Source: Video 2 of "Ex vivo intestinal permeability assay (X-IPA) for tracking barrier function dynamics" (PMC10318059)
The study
The authors keep intact gut segments from 14-day-old C57BL/6 mice alive in a culture device, infuse fluorescent FITC-dextran into the lumen, and film the surrounding medium to follow gut permeability over time.

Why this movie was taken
It applies the assay to small intestine (ileum). Top row: Ctrl, FITC-dextran in sterile medium only. Bottom row: FITC-dextran plus EGTA, a calcium chelator that acts on tight junctions. Left: green FITC-dextran fluorescence from a Dino-Lite digital microscope. Middle: pseudo-colours from the analysis software, showing fluorescence intensity in the medium outside the gut; the segmented tissue is excluded from the measurement. Right: a plot of normalized mean fluorescence intensity of the medium (EGTA red, Ctrl green). Frames are 10 min apart in an experiment of about 4 h. The plot reads 220 min in both the first and last frames, so it is not a reliable running clock. No scale bar.

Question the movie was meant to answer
How does fluorescence in the medium around the small intestine behave over time, with and without EGTA in the lumen?

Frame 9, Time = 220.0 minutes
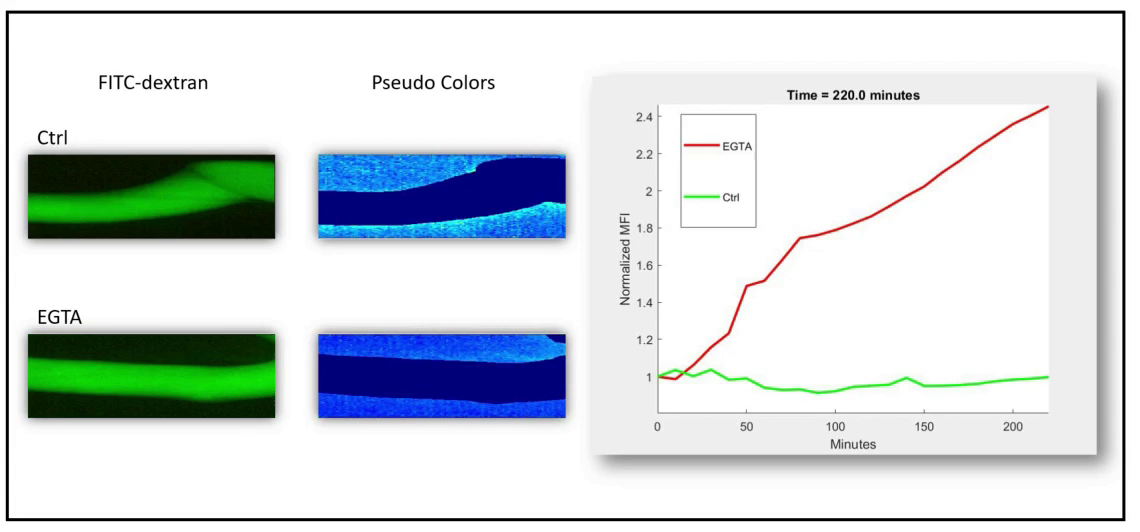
Each ileum segment is a living tube whose lumen is lined by a single sheet of enterocytes. Tight junctions seal the gaps between these cells, normally keeping large solutes such as dextran inside while the epithelium absorbs nutrients. FITC-dextran fills both lumens, so each gut glows along its length against dark medium. Dextran that leaks must pass the epithelium, then lamina propria, muscle and serosa, before it counts as signal in the medium.

EGTA tests the seal's dependence on calcium. In cultured intestinal cells, removing extracellular calcium disrupts E-cadherin pairing, and contracting actomyosin rings then probably pull the junctions apart (PMC1444913), opening the paracellular route.

Both guts look intact, with no visible plume from either wall. The plot already shows the whole experiment: control medium stays near its baseline (about 0.92 to 1.04), so its barrier holds, while EGTA medium rises after about 10 min to roughly 2.45, consistent with progressive leak. The short lag probably reflects calcium depletion, junction opening and diffusion through the wall. The EGTA pictures have just jumped from bright to dark medium, as if restarted at time zero, while the control pictures have not changed and probably still show 220 min, so the two rows are not contemporaneous here. The intensity map reads higher around the control although its medium is the darker one in the fluorescence image, so map levels should not be compared between guts.

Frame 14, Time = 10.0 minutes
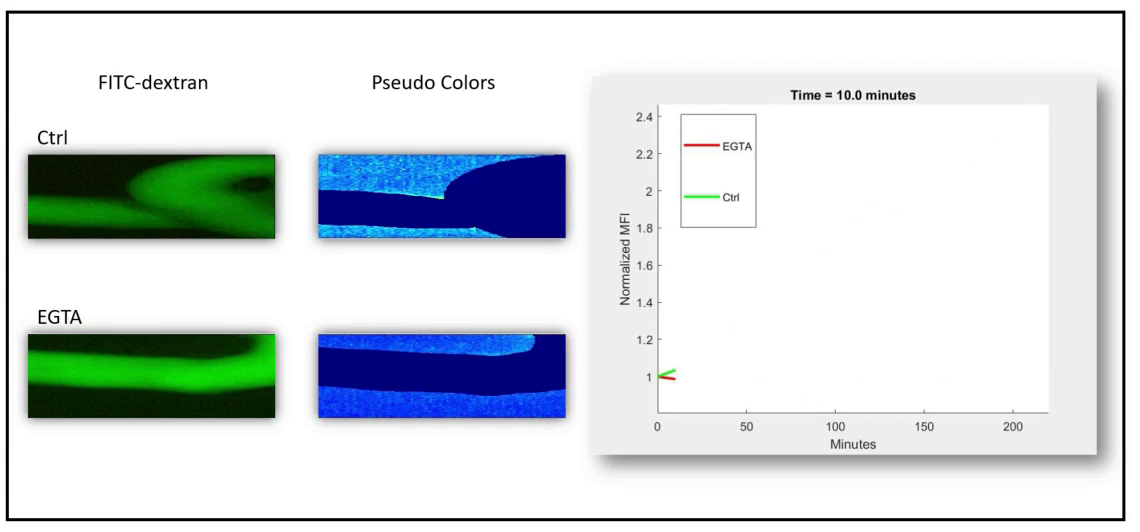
Both epithelia are still holding dextran back at 10 min, even with EGTA in one lumen. Normalized medium fluorescence is about 1.03 for control and 0.99 for EGTA, a gap too small and in the wrong direction to indicate EGTA-induced leak, and the medium far from the EGTA gut has not brightened. The chelator has probably not yet opened enough junctions, or dextran has not yet crossed the wall.

The EGTA segment bends more sharply at one end than at the start. Smooth-muscle contraction could do this, as could infusion pressure or passive settling. The brighter medium inside the bend may be glow from the nearby lumen, so it is weak evidence of local leak.

The control ileum lies in a tight loop at 10 min, and the tissue outline in its intensity map, which still shows the starting state, is already broad at that end. The control image it replaces probably belonged to the end of the experiment, so its apparent folding and dimming here is a return to the start of the film rather than contraction, dilution or loss of dextran.

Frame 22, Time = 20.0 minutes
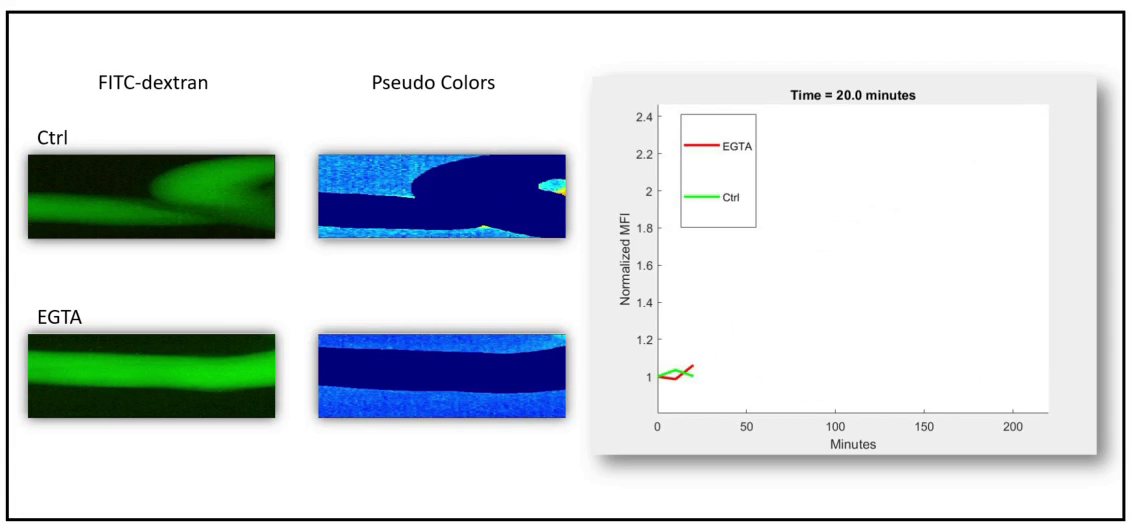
The EGTA-treated epithelium is probably beginning to let dextran through. Its normalized medium signal rises from about 0.99 to 1.07 while the control falls back from 1.03 to about 1.01. The averaged step is little larger than the control's own fluctuation, but medium far from the EGTA gut brightens by about a tenth, which the control's far medium does not do. Calcium-starved junctions are probably loosening along the sheet, since no plume marks a local tear.

The EGTA segment has also straightened. The bright medium inside its bend largely vanished with the bend, supporting glow from the nearby lumen rather than local leak, and the overall signal rose anyway. This reversal makes passive settling less likely, and fits muscle relaxation or a change in infusion pressure.

The control loop has shifted too. Its intensity map trails the plot by one reading, so the bright medium now outlined inside the loop belongs to 10 min, when the control average briefly rose. Medium away from the loop was no brighter then, so glow from the surrounding gut probably made that small bump, not leak.

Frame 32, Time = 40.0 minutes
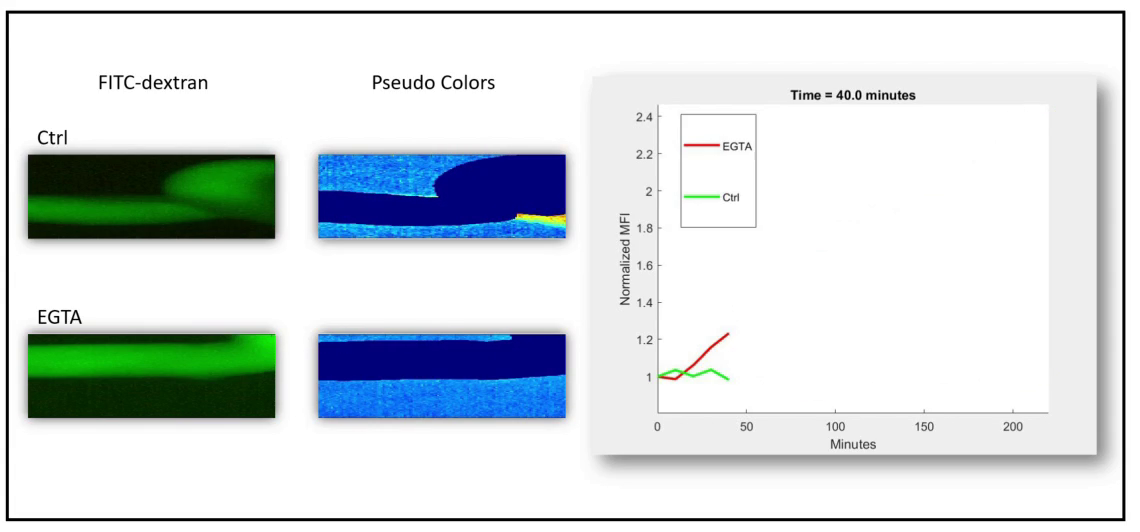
The EGTA-treated epithelium is now clearly leaking: its normalized medium signal climbs from about 1.07 to 1.16 and then 1.24, well outside the control's wobble (1.01, 1.04, 0.99). This confirms that the small step at 20 min was the start of the rise. Gains of roughly 0.08-0.09 per 10 min suggest steady flux through many loosened junctions, fed by a large luminal pool, rather than a sudden rupture. The medium along the EGTA gut also brightens broadly and evenly, even far from the wall, with no visible jet, though mixing could blur a small local leak.

The EGTA lumen dims along most of its length by 40 min but brightens where the gut curves away at one end. The segment has moved, so muscle-driven redistribution or a focus change is likelier than depletion by leakage.

The control barrier still holds. A bright patch grows beside its folded loop in the map for 30 min, the reading at which its average peaks at 1.04, while medium away from the gut stays level. The patch therefore probably makes that peak, as glow from dim gut tissue that segmentation missed, although a small local leak cannot be excluded.

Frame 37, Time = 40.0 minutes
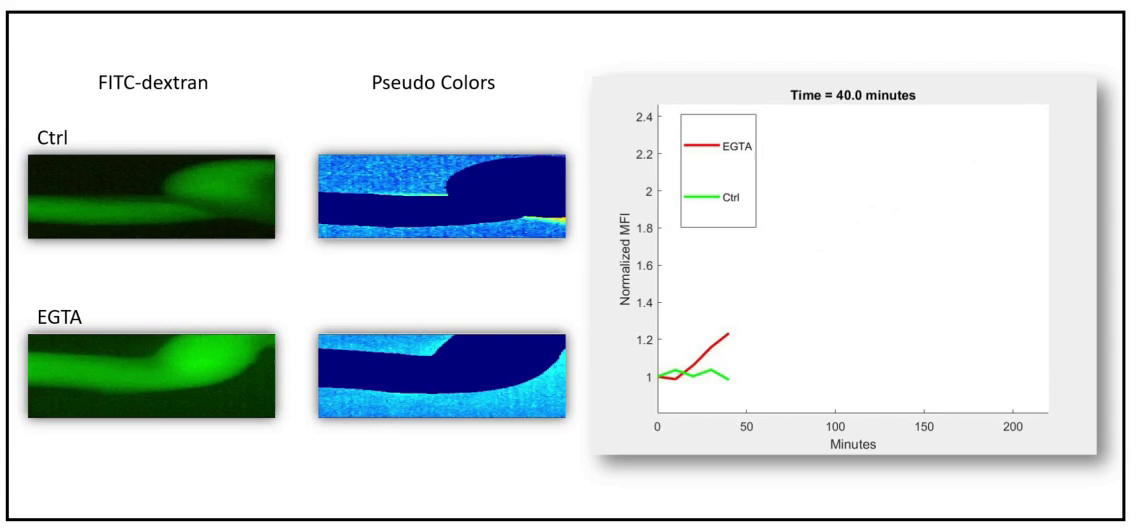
The EGTA-treated ileum releases a burst of dextran: the medium brightens by about a quarter within one reading, the largest rise so far, and does so equally beside the bend, beside the straight stretch and well away from the wall. The clock and curves remain at 40 min although the EGTA tissue has changed, so these EGTA images probably belong to the next reading, and this step has no plotted value yet. No jet marks a tear, which still fits leak through many junctions, although extra brightness close to the bend may include glow from the lumen.

The EGTA segment has curved again and now shows a broad, bright bulge at the bend, while its straight part dims. Its wall has probably contracted or been pushed by infusion, pooling luminal dextran there. A pressure pulse of this kind could drive dextran through junctions already loosened, which would explain a burst, but pressure is not measured.

The control fluorescence image is unchanged. In its map, now at 40 min, the bright patch beside the loop shrinks as the average falls from 1.04 to 0.99, again supporting missed tissue rather than local leak.

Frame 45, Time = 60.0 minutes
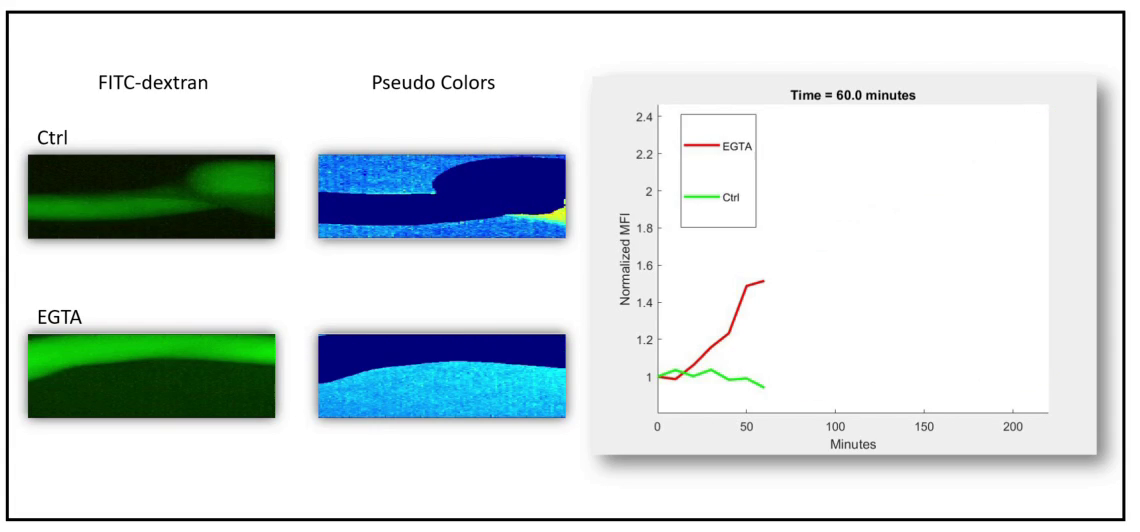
The EGTA-treated epithelium has leaked a large pulse and then nearly pauses: its normalized medium signal jumps from 1.24 to about 1.49 at 50 min, then edges to about 1.52 at 60 min. The jump confirms the burst seen around the bulge. It survives after the bulge leaves view, and medium far from the wall keeps it too, so most of it is probably escaped dextran rather than lumen glow. The pause is also present in medium well clear of the gut, so a change in the sampled area does not explain it. Flux may have dropped as the bulge and any luminal pressure behind it relaxed; a single slow step does not show that junctions resealed.

The EGTA segment now arches along the edge of the view, probably moved by muscle contraction or infusion pressure. Its lumen is bright again along its length, so dextran is still available to leak.

The control barrier holds, falling to about 0.94 as its loop draws back slightly. In its map, one reading behind at 50 min, the bright patch returns where the tissue mask has retreated, again pointing to missed tissue rather than leak.

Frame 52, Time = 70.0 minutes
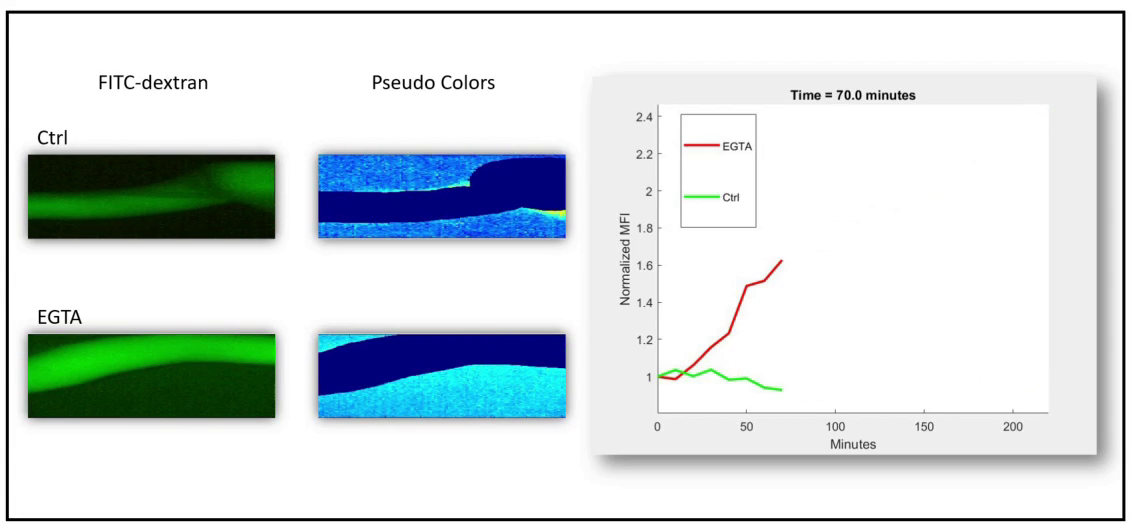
The EGTA-treated epithelium is still leaking: its normalized medium signal climbs from about 1.52 to 1.62, back to roughly the pace of the early rise. Junctions that had resealed should not resume leaking so soon, so the 60-min pause more likely followed a passing drop in driving pressure or mixing, and the paracellular route probably stays open. The medium brightens fairly evenly, even far from the wall. That fits dextran mixing after crossing many loosened junctions better than a jet from a tear, though diffuse signal cannot locate the exit sites.

The EGTA segment has shifted so that medium now shows on both sides at one end, and that newly exposed medium is bright too, although lumen glow may add to it there. The lumen remains strongly fluorescent, so a driving gradient persists.

The control barrier holds at about 0.93. Its folded loop draws back and blurs, probably through contraction or a focus change. In its map, one reading behind, the bright patch shrank as the average fell to about 0.94, again favouring missed tissue over leak.

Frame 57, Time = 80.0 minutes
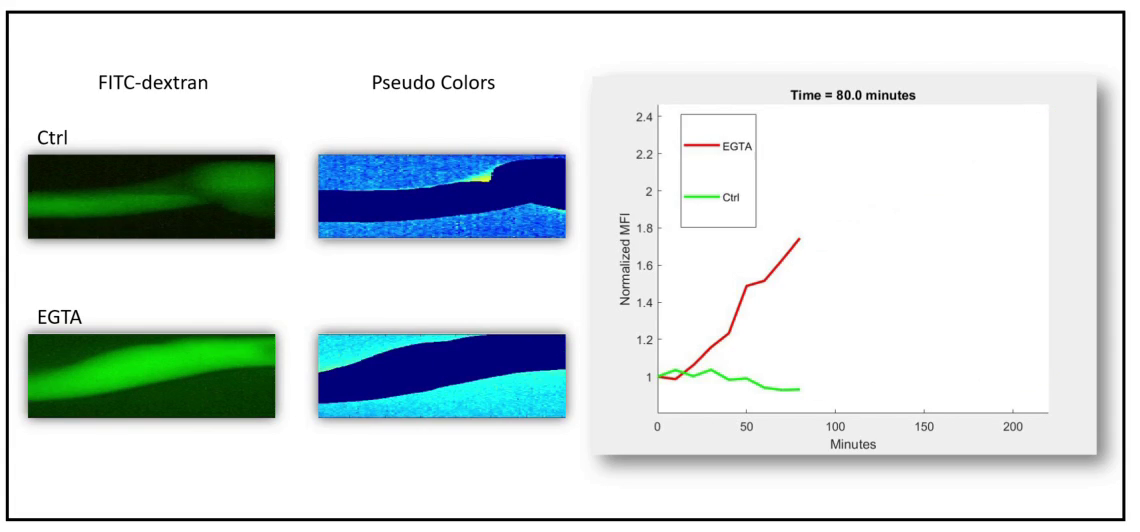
The EGTA-treated epithelium leaks on at a nearly steady pace: its normalized medium signal rises from about 1.62 to 1.74, matching or slightly exceeding the previous step. With no sign of a plateau, the junctions are probably still open and luminal dextran still far exceeds that outside, so little back-diffusion slows the flux. Infusion may also be replenishing the lumen, which stays bright.

The EGTA segment has swung from an arch into a gentle S, probably through muscle contraction or infusion pressure. Medium is now exposed along both flanks and is bright on each, supporting escape along much of the tube and mixing rather than a one-sided tear, although lumen glow may contribute near the wall.

The control barrier holds at about 0.93, and its folded end now looks broader. The map for the previous reading shows bright medium in the angle on one side of the fold and none left on the other, with no change in the average. Bright spots that move around the fold without building up favour glow or missed tissue over leak.

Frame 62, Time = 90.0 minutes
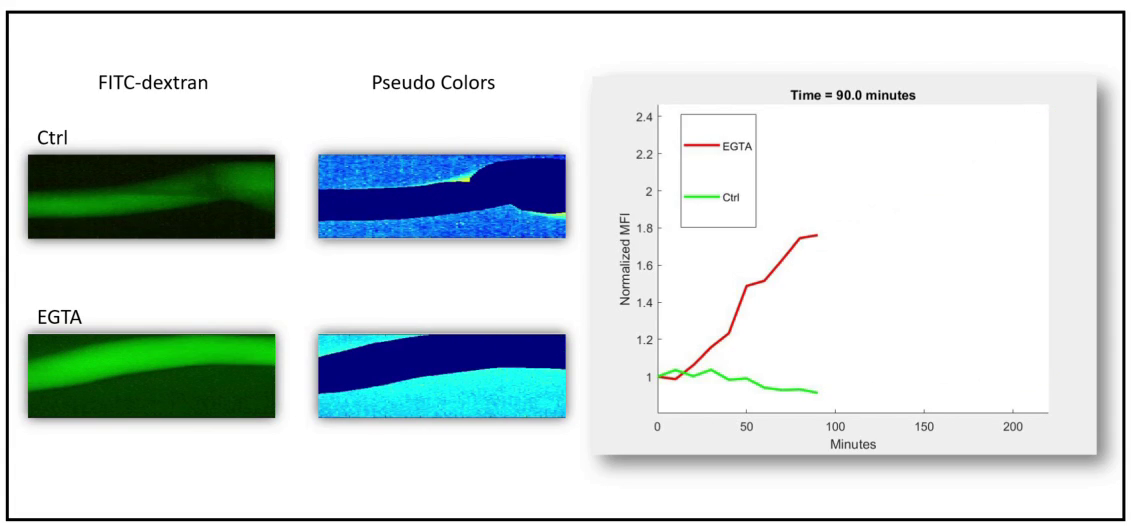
The EGTA-treated epithelium probably remains leaky, but its normalized medium signal gains only about 0.02 (1.74 to 1.76) after a rise of roughly 0.12 in the previous step. Medium well clear of the gut still brightens by about 4%, against about 6% in the step before, so the near-halt in the average is partly a matter of posture: the S-shaped gut probably added more lumen glow to the previous reading than the present arch does. Partial junction resealing or a weaker gradient could account for the remaining slowdown, and one point cannot establish a plateau.

The EGTA segment has changed from a gentle S to a smoother arch, and its dimmer end has brightened to match the rest. Muscle contraction or infusion probably spread the luminal dextran more evenly, so a large supply remains.

The control barrier holds, at about 0.92. Its folded end dims and shifts. In its map, one reading behind, the patch in the angle shrinks while a thin bright rim appears along the other side of the fold, again favouring tissue glow or missed tissue over leak.

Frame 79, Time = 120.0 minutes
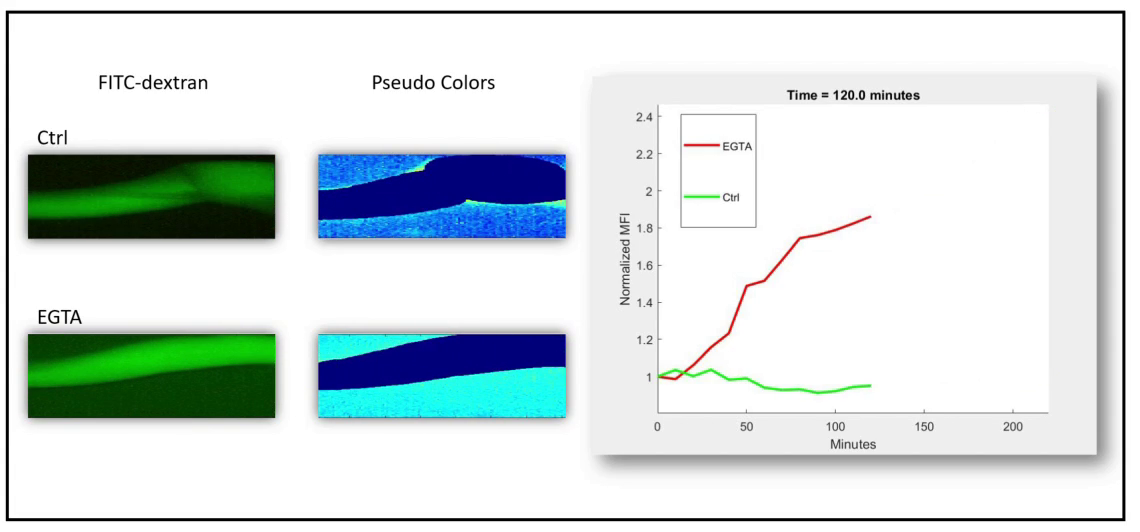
The EGTA-treated epithelium keeps leaking, but more slowly: its normalized medium signal climbs evenly from about 1.76 to 1.86, roughly 0.03 per 10 min against about 0.12 just before 80 min. The gut changes posture only modestly, from an arch toward a gentle S, and medium well clear of it slows as well, so posture cannot be the whole cause. Net flux has probably fallen, perhaps through partial junction recovery, lower luminal pressure or a smaller gradient, although the lumen still looks bright. The continuing rise, and the final value near 2.45 shown at the start, argue against a plateau.

The control barrier still holds, although its signal drifts up from about 0.92 to 0.96. Its folded end balloons along the tube at 110 min and has already drawn back by 120 min, so the swelling is transient, probably contraction or infusion moving luminal dextran. The map, one reading behind, still outlines the swelling, with a bright rim hugging it. Medium far from the fold also brightens by a few percent, and the straight part of the control lumen is slowly brightening, so glow, infusion or illumination drift could explain the small rise better than the rim alone.

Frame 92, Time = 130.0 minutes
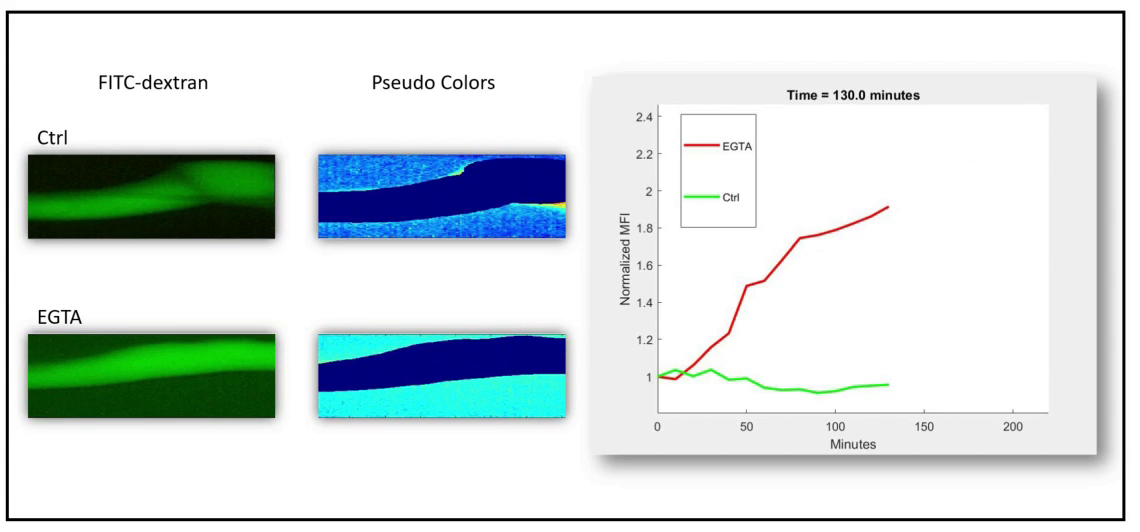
The EGTA-treated epithelium is still leaking, perhaps slightly faster: its normalized medium signal rises from about 1.86 to 1.92, a gain of 0.06 against roughly 0.03 in each of the preceding steps. Medium well clear of the gut speeds up too, so the gain is not only lumen glow. Progressive junction resealing or a running-down gradient should make the gains shrink, so this weakens both as explanations for the slowdown after 80 min, although one step is thin evidence. The segment has also moved, with one end drawing in from the edge of the view and exposing a strip of medium beside its wall. The medium is about equally bright on both flanks, which still fits diffuse escape and mixing, and the lumen remains full of dextran.

The control barrier holds at about 0.96 and its folded end hardly changes from 120 to 130 min; the narrowing in its map is the trailing record of the earlier transient bulge. A bright rim appears where the tissue mask has pulled back while the average barely moves, which again favours glow or missed tissue over leak.

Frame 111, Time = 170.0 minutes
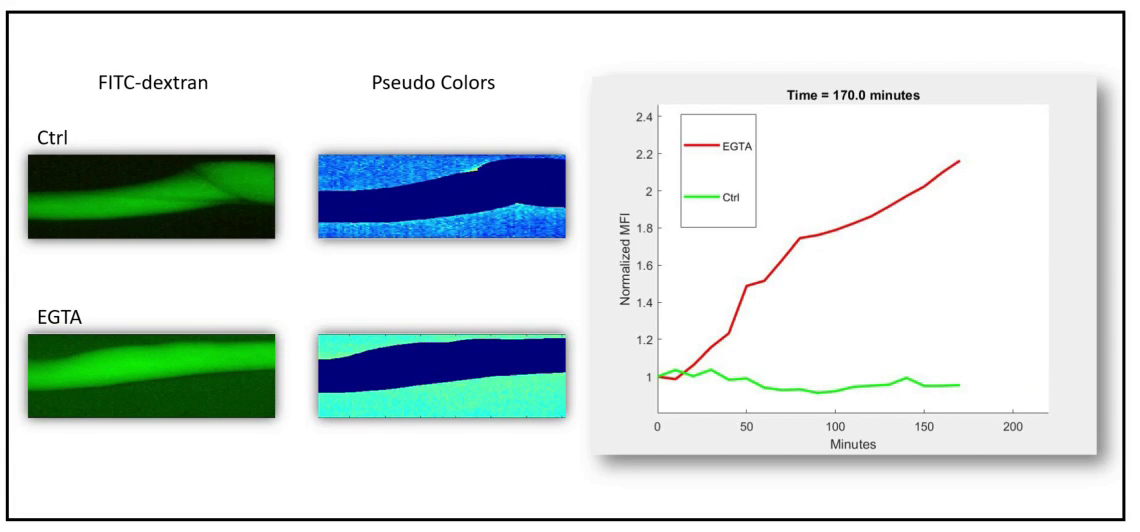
The EGTA-treated epithelium is leaking faster again: its normalized medium signal climbs from about 1.91 to 2.16, roughly 0.06 per 10 min, about twice the pace between 90 and 120 min. Progressive junction resealing or a dwindling gradient should not let the rate recover, so my 120-min suggestion of these as causes of the slowdown now looks unlikely; changing luminal pressure, mixing or sampling fits better. The gut changes posture little, while medium brightens on both flanks and far from the wall, so escaped dextran probably explains most of the gain. The lumen swells and brightens toward one end, probably as fluid shifts or infusion continues, so supply is not exhausted.

The control barrier holds. Its signal rises to about 0.99 at 140 min as the folded end balloons and blurs beside a bright patch, then returns to 0.95 as that end draws back and the patch disappears. Leaked dextran should linger unless diluted or cleared, so this reversal favours tissue glow over leak.

